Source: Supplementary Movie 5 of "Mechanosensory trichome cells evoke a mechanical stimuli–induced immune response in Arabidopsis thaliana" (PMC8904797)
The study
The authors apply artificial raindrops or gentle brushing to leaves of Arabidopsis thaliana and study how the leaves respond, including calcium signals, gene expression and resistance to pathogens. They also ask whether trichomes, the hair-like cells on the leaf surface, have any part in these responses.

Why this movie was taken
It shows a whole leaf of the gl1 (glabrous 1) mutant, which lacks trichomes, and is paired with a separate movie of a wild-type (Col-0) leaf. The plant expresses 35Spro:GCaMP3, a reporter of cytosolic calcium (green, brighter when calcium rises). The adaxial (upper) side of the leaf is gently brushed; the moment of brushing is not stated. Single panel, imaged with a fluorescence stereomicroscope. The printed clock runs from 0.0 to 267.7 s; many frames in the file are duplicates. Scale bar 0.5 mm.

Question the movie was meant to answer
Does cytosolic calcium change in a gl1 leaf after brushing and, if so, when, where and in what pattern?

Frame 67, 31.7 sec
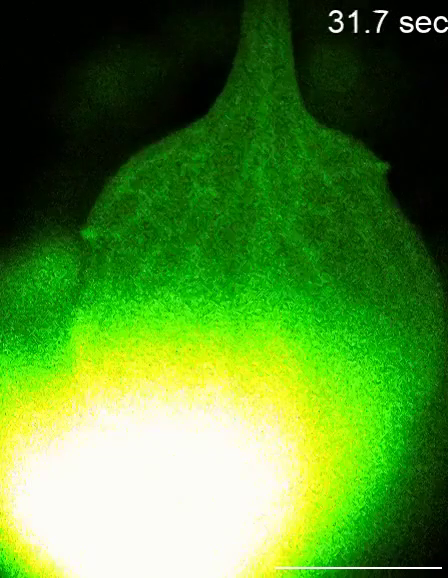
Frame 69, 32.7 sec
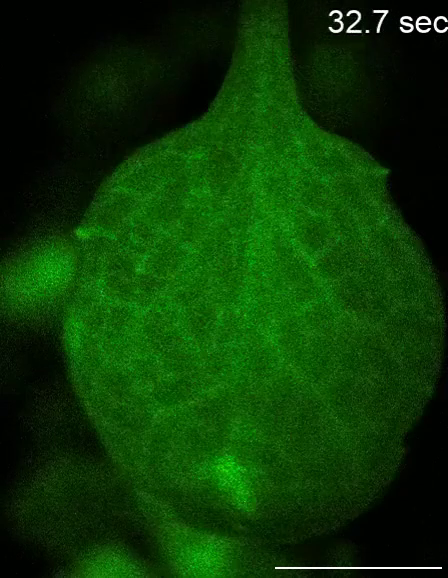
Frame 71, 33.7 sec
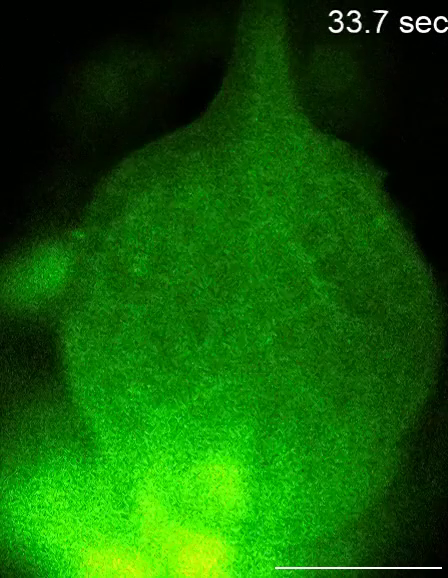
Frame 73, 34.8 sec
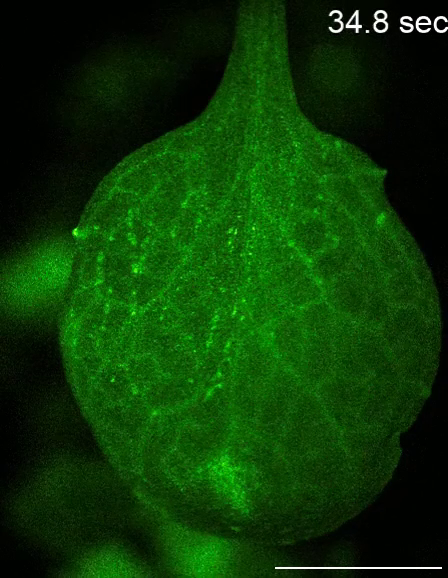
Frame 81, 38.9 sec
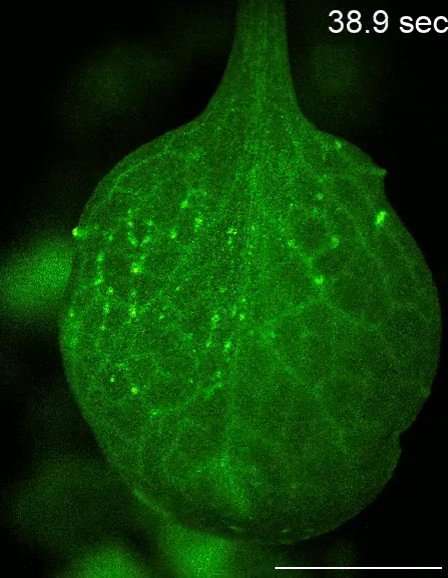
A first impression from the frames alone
The same tip site responds twice: a fast surface-like patch, then a slow vein-shaped rise after a quiet gap. Seen: a compact GCaMP3 patch is present about 1-4 s after brushing and has nearly gone by about 44 s. With the leaf still and no brush in view, the signal rises again from about 66 s, peaks at about 100-105 s and decays slowly. The second rise is narrower and follows the vein, so it is not a simple re-run of the first. Known: fast stretch-channel entry and slower store release or wound-type signalling are separate routes to calcium in plants. Inference: touch may first excite superficial cells and then, after a delay of about 36 s, vein-associated cells below them. The background does not predict a second phase in a leaf without trichomes.

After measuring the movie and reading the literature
Brushed hairless leaf tip brightens twice, second slowly
In one brushed hairless Arabidopsis leaf, a single spot at the tip shows a quick calcium flash and, after a lull, a slower rise in the same spot that starts as a narrow streak and widens; the paper's own averaged curve already shows such a double rise for whole hairless leaves.

What is not tested comes first. There is one gl1 movie, with one such patch, no sham brushing, no image that separates cell layers, and no channel mutant or inhibitor. The cause of either phase is therefore open.

The leaf, which has no trichomes, was brushed at about 30.7-33.7 s. A patch at the far end of its midvein brightened twice. It stands 68 grey levels above its surroundings at 34.8 s, drops to about 11 by 50 s, rises again from about 58-63 s and reaches 55 at 98 s. The leaf hardly moves, and ring, petiole and background do not follow this course. The double response is real at this site.

The first reader's description of the second rise is half right. At its peak it covers almost the same area as the flash (correlation 0.92, Dice 0.88) and favours vein ridges no more. It is narrow only at its start, 15-17 px against 27 px, and in its tail. What separates the phases is how they evolve. The flash fades at the same moment at all distances. The second rise reaches half height at 75 s on the axis and 86 s at 16 px, with outward delay in 4 of 4 quadrants whichever background is subtracted.

The double rise is not special to hairless leaves. The midvein patch does the same in 2 of 2 wild-type movies. The paper's Fig. 5b plots the same shape for nine gl1 leaves, with a maximum near 120 s, although the text says only that concentric waves are compromised. The reader's remark that nothing predicts a second phase without trichomes is contradicted by that figure.

Several measurements speak against a simple local rule. Only 15 of 58 small bright dots in this leaf have a local second rise. One brushed region of Movie 1 only decays. The base of the Movie 4 leaf rises late without any flash.

Surface cells first and vein cells later is compatible with the narrow start and outward delay, but a widefield stereomicroscope cannot show it. A slow wave from the most strongly pressed cells fits equally well. The nearest other paper, PMC10511701, reports lasting touch-evoked calcium in the main vein.

What is left as new is small: a delayed, outward-moving rise at one brushed midvein site in one gl1 leaf. One wild-type midvein patch has a similar outward delay, but trichome waves were not excluded there. Replicate gl1 leaves pressed on and off the midvein, with layer-resolved imaging, would decide it.

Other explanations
(1) Superficial cells first, vein-associated cells second (first reader): about 0.25, compatible with the main explanation. For: narrow start and tail on the midvein axis, outward delay. Against: same footprint at peak, no greater vein selectivity. Layers cannot be separated here.
(2) Slow wave from the hardest-pressed or bruised cells: about 0.35, also compatible. For: outward delay, tail that never recovers. Against: nothing shows damage; untested.
(3) Focus, movement, drying or lamp drift: below 0.05; pH or optical path change not formally excluded.
(4) Spontaneous rise unrelated to touch: about 0.05; same footprint as the flash, repeats in brushed wild type; no sham movie.
(5) Outward delay made by mixing with the later leaf-wide rise (half-rise 92-98 s) or by narrow-core light scatter: about 0.15; four references leave it in place, and the flash, under the same optics, shows no such delay.

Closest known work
Nearest: PMC8904797 (source, opened): two-phase whole-leaf gl1 trace, Fig. 5b. Same genotype, stimulus and shape. Left as new: the local footprint and the outward delay of the second phase at one site.
PMC10511701 (opened, passages): touch raises calcium in trichomes and the main vein, still raised after 120 s; the trichome response is strongly reduced in a glr3.1/3.3/3.6 triple mutant; gl1 response compromised. Same: lasting vein-associated touch response. Differs: gentler touch, minutes-slow leaf response, no flash-then-second-rise at one gl1 site in the passages read.
PMC3848705 (opened, passages): sweeping wild-type leaves gives a rapid calcium change; gl1 still gains touch-induced resistance without dead cells; no two-phase description in the passages read.
PMC3927637 (opened, passages): salt gives a fast peak then a slow wave in mature leaves; other stimulus, longer scale.
PMC10286661 (abstract only): biphasic extracellular-ATP response in roots; analogy only.

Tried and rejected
Drift or focus and global brightness change: rejected. Narrower second footprint: rejected at the peak. Greater vein selectivity late: rejected. Second phase as a rule at every brushed dot: rejected, 15 of 58 (average trend p = 0.06). Late rise confined to flashed areas: contradicted by the Movie 4 base. Width across the wild-type midvein in Movie 4: not usable, trichome waves enter the profile and up to 39% of late values are near saturation. Pre-brush registration is unreliable (leaf moved about 28 px, tip differently), so no absolute dF/F is given. Nine literature searches found no paper describing this local sequence; they cover open titles and abstracts only, and relevant closed papers were not readable.

